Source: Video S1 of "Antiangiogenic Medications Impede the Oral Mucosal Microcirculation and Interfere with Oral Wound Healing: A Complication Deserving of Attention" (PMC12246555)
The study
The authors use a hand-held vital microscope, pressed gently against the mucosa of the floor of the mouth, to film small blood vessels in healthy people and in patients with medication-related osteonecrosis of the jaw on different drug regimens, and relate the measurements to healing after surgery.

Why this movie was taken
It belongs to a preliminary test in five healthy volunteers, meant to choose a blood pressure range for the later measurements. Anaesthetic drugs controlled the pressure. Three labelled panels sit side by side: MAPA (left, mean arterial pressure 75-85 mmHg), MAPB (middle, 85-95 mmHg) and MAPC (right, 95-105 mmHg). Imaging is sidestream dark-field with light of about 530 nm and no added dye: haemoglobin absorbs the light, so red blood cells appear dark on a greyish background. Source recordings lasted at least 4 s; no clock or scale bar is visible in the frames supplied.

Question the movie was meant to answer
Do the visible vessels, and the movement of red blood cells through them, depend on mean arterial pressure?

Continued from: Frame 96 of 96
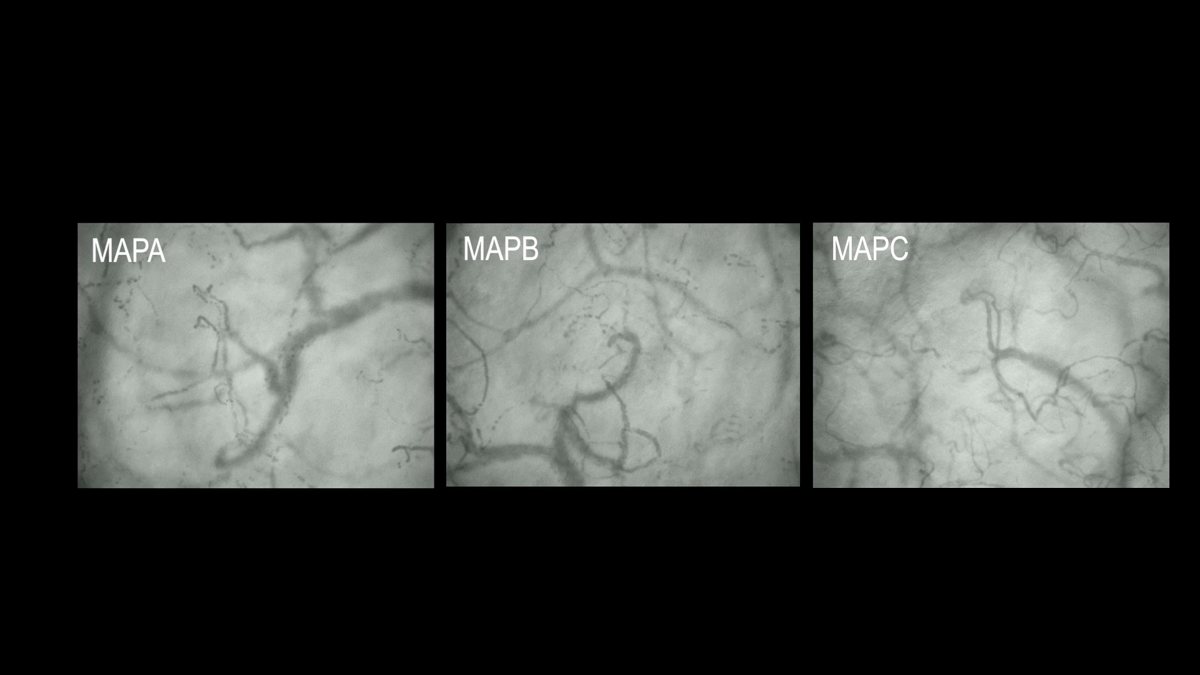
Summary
Floor-of-mouth mucosa has superficial capillaries over broader vessels that probably feed or drain them. Only red cells are visible, so each dark line or bead records where cells are inside an unseen tube. No clock is shown, so times are frame numbers.

Red cells occupied vessels in all three beds throughout, but they moved very differently. In MAPA, the beads of the capillary beside the trunk held their places from frame 1 to 96, so those cells were stalled. The trunk is a venule: its blood drifted from converging branches toward the wider end by roughly four trunk widths, interrupted by brief backward pushes near frames 4, 23, 42, 60 and 79. In MAPB, several bead rows barely moved, but a slender arched capillary flowed throughout, nearly stopping around frames 16-20 and 71-76. In MAPC, plasma gaps crossed the angular capillary in frames 7-9, 29-31 and 89-91, always away from the arch, and the arch showed single-frame gaps near 39 and from 87 to 93.

Many other changes in MAPC, such as the exchange between thin and deep vessels near frames 32 and 84, fit tissue sliding through focus. Trunk calibre showed no secure change, and no recruitment of vessels was established.

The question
The movie answers this partly. Vessels containing red cells are visible in all three bands, so nothing suggests gross capillary emptying between 75 and 105 mmHg. Visible filling is not flow, however: in MAPA many cells were present but hardly moved. The vessels that could be tracked rank MAPA slowest, MAPB intermediate and MAPC fastest; MAPC's gaps covered about six times the distance per frame of cells in MAPB's arched capillary, if scale and frame rate are shared.

That order fits faster flow at higher pressure but does not prove it. The fields contain different vessels, very few could be tracked, and stalled dots also persisted in MAPC. Probe pressure can itself slow or stop venular flow (PMC2915944), and anaesthesia has been associated with lower pressure and poorer sublingual flow together (PMC9581143). In septic shock, by contrast, raising pressure with norepinephrine did not improve sublingual flow (PMC2717464). Repeated recordings of the same vessels would be needed.

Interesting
1. MAPA's venular blood was pushed back about every 19 frames. If the 96 frames span about 4 s, this is near 75 per minute, and MAPB's capillary slowed on a similar interval, so a heartbeat is likely. Confidence in the rhythm is fair, in its cause moderate. Simultaneous ECG and a probe-force sensor would separate pulse from probe movement.

2. Stalled and moving vessels lie side by side in MAPA, and MAPB is mixed. Low driving pressure, local resistance or probe compression could explain this. Confidence in the stall is high, in its cause low. Lifting the probe slightly, then stepping pressure up and down over the same field, would test these explanations.

3. Gaps cross MAPC's angular capillary repeatedly and fast. They could be plasma gaps or unseen white cells. I am confident of their direction, not of their nature. High-speed imaging with labelled white cells in an animal model could separate them.

4. A row of dots beside MAPC's winding capillary kept its place relative to the bend from about frame 20 to 96. It could be stalled red cells or loop tips seen end-on. Confidence in stalling is low; focus stacks would reveal loops.

